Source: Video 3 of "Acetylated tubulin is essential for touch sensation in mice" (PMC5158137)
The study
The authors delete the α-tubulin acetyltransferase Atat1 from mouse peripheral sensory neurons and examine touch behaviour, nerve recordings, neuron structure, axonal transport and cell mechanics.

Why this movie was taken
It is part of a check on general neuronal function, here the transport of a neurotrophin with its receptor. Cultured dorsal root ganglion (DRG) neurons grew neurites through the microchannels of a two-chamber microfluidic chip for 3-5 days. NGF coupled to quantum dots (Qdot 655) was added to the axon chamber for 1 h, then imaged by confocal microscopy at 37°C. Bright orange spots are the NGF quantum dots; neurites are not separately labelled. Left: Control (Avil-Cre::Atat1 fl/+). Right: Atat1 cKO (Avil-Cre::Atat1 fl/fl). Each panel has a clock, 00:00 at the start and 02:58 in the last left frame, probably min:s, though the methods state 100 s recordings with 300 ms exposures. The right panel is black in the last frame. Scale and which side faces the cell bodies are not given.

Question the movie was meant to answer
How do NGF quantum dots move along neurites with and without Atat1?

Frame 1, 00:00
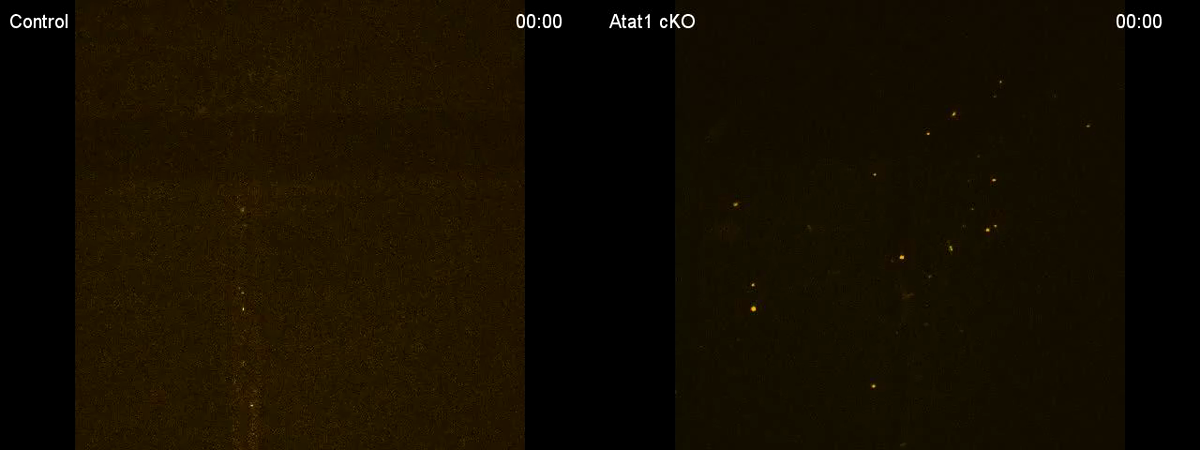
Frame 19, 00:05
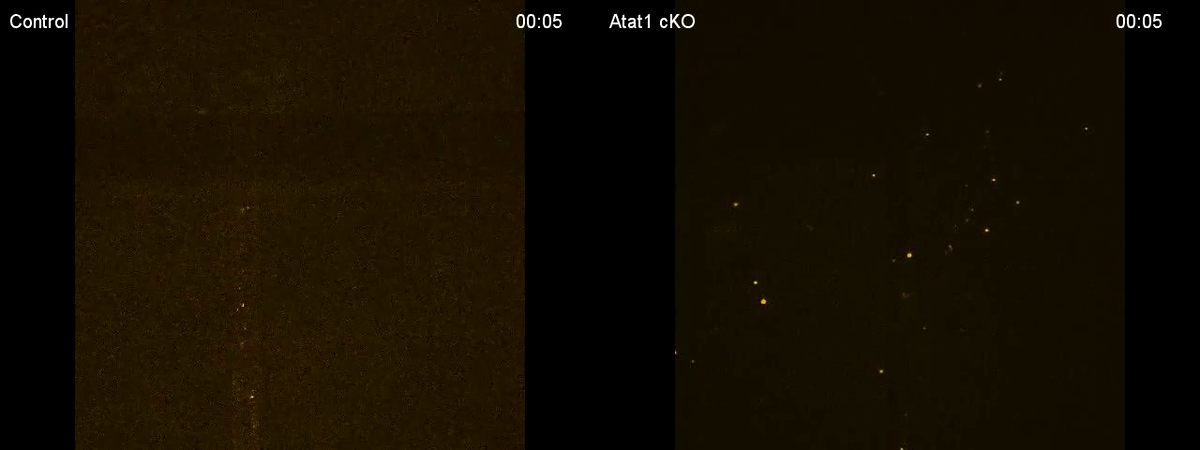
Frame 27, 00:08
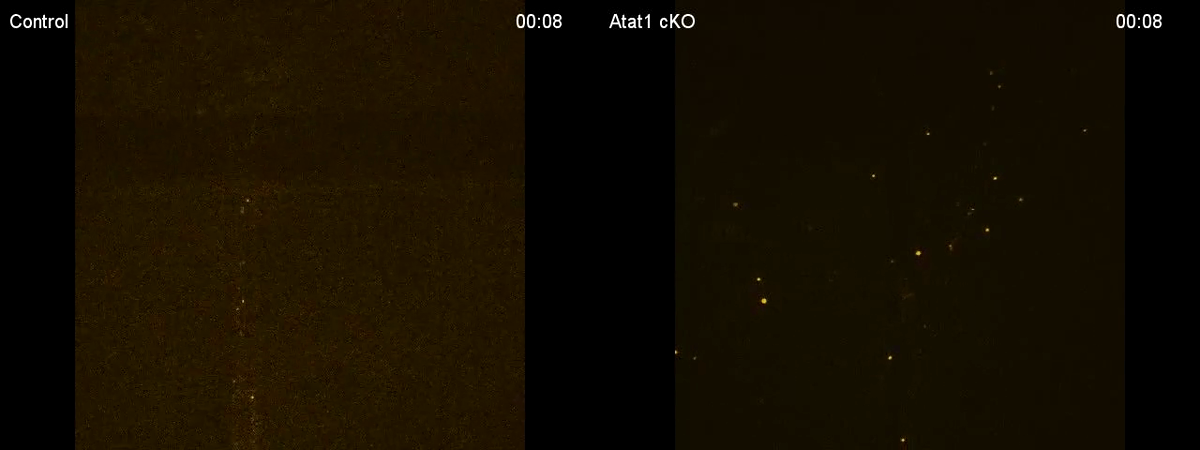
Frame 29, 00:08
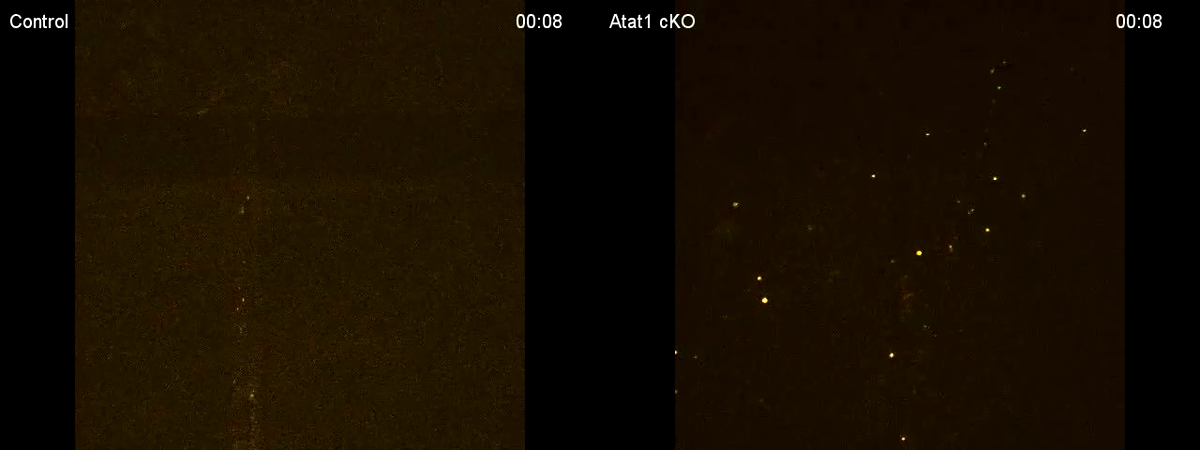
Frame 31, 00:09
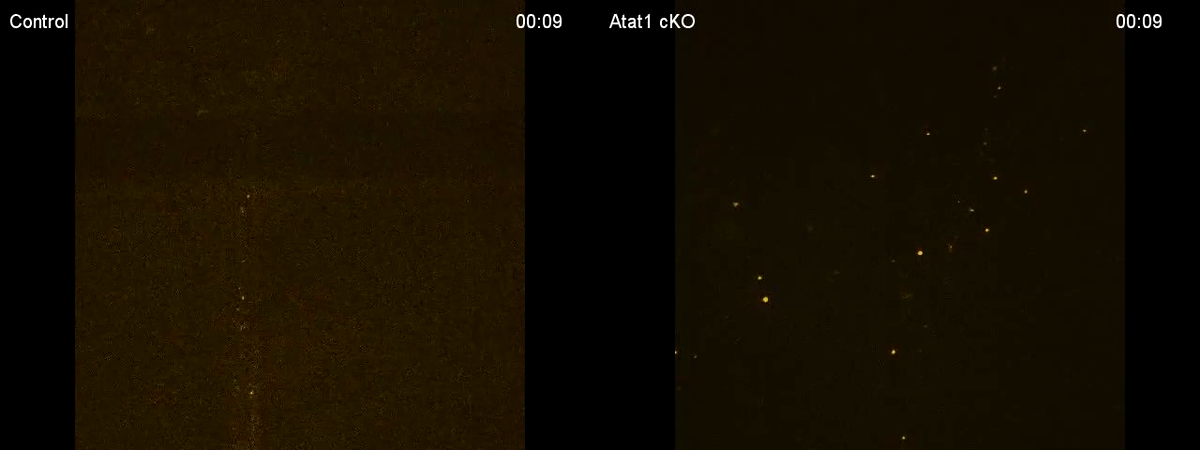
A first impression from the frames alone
One NGF endosome travels the wrong way for almost the whole record, back along the path of forward cargo, to about where a forward runner began. Frames: the reverser is already present at the start, parked, and then moves backward in bouts. By about 02:15 it reaches almost the position where a forward endosome sat at 00:00. I see no clear forward run. The shared stretch takes the forward runner about 35 s (00:00-00:35) and the reverser about 74 s (01:01-02:15), pauses included. This internal comparison needs no scale. Established: axonal microtubules are mostly plus-end distal, and TrkA endosomes can also move anterogradely. Inference: this persistence looks less like brief motor slippage or tug-of-war than like a committed kinesin cargo, such as a recycling or redelivery carrier holding NGF. An antiparallel axon in the bundle would instead make it ordinary retrograde transport.

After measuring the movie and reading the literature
One NGF cargo travels backward for three minutes
In one nerve-cell culture lacking Atat1, one of about 42 moving spots of labelled growth factor travels against the traffic in bouts through most of a three-minute record, a behaviour already reported for about a tenth of such vesicles, and the movie cannot show whether it shares an axon with the others.

The tests that would decide the mechanism cannot be run on this movie: there is no membrane or microtubule polarity label, no endosome marker and no scale. What can be settled is whether the wrong-way cargo is real.

NGF taken up at axon tips is expected to ride dynein toward the cell body. In the Atat1 cKO panel nearly all cargo moves to the upper right, which I infer to be somaward. One bright spot of about 42 moving cargoes goes the other way. I tracked it through the record and drew a kymograph. It moves 165 px backward in 177 s, in bouts with pauses, never forward by more than 4 px, and is nearly still at the end. By 02:15 it is at 78 px, where a forward runner stood at 76 px at the start. When it meets that runner, size and signal are the same before and after for each; they cannot be separated just after the meeting, but they can from f230. Drift is far too small to matter. The observation is real.

Whether it shares an axon with forward cargo is unresolved. Over one 20 px stretch it lies 1.8 px from the drift-corrected line of five out of five forward cargoes. Against that, a second apparent gap loses support after drift correction, elsewhere it coincides with forward cargo, and one forward runner also leaves the common line by up to 2.8 px. A constant offset, the first reader's refuting test, is absent. I hold ordinary retrograde transport in an antiparallel neighbour (50%) and a kinesin-driven carrier in the same axon (45%) almost equal. A pause-site test was inconclusive.

Another cKO path carries two dimmer or shorter wrong-way runs. In the control, 0 fragments reverse by >20 px against 12 forward, though one cargo backs up about 20 px. These counts show no link to Atat1.

The source paper does not mention direction, and the two figures of this experiment discard it. The literature has the finding: PMC4735336 reports, in DRG neurons with NGF on the axon side, an average of 9% anterograde vesicles, distinct from brief back-steps, lasting over 60 s and up to about 100 um, and says earlier quantum-dot work saw about 10%. PMC9008462 finds reversals rare for BDNF. What remains new is only one example in an Atat1 cKO culture.

The finding is a correct sighting of a known minority behaviour whose cause this movie cannot show. A membrane label with EB3 along this path would settle it.

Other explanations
1) Persistent kinesin-driven anterograde NGF carrier in the same axon (about 45%). For: PMC4735336 reports this in DRG axons after axon-side NGF, average 9%, >60 s and up to about 100 um; the lane merges with forward cargo over s=130-180; no forward run. Against: separate lane at s=104-124. Recycling or redelivery identity is untested. 2) Identity swap at a meeting (about 3%): against, size and signal before and after; for, they are not separable at f185-225. 3) Slippage or tug-of-war (about 2%): against, 165 px net with opposite excursions of 4 px or less. 4) Drift (<1%): 165 px against at most 1.4 px. An effect of Atat1 loss is not supported by one field per genotype.

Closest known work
Nearest: PMC4735336 (opened). Same: DRG neurons, compartmented device, NGF on the axon side; an average of 9% of vesicles move anterogradely, explicitly distinguished from short back-steps, for >60 s and up to about 100 um; it says the earlier Qdot-NGF study (its reference 17) also had about 10%. Differs: dye label, rat, no Atat1 deletion. Left as new: only that one such run is seen in an Atat1 cKO culture. PMC9008462 (opened): BDNF-Qdots in DRG axons almost always somaward, two temporary reversals. PMC4148448 (opened): NGF and rabies velocity distributions include anterograde values. PMC5187584 (opened): scores QD-NGF as anterograde, retrograde or bidirectional. PMC6385319 (opened): Rab5 endosomes bidirectional with retrograde bias. PMC5856830 (opened): TrkA endosomes scored in both directions. PMC5172536 (opened): NGF-Qdot retrograde transport, nothing on anterograde in the passages read. PMC1959439 (original Qdot-NGF paper) could not be opened.

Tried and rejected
Shared pause sites as evidence for one axon: r=0.26, reached or exceeded in 10% of circular shifts, not convincing. Constant lateral offset: not found, it varies from about -2.3 to +1.6 px. Second lane gap at s=214-244: not supported after drift trend. Path RMS: reverser against forward 0.72-1.89 px, forward against forward 0.27-1.26, overlapping. Bounce at the meeting: rejected by size and signal. My tracker swaps some forward identities at crossings, so forward counts are approximate.

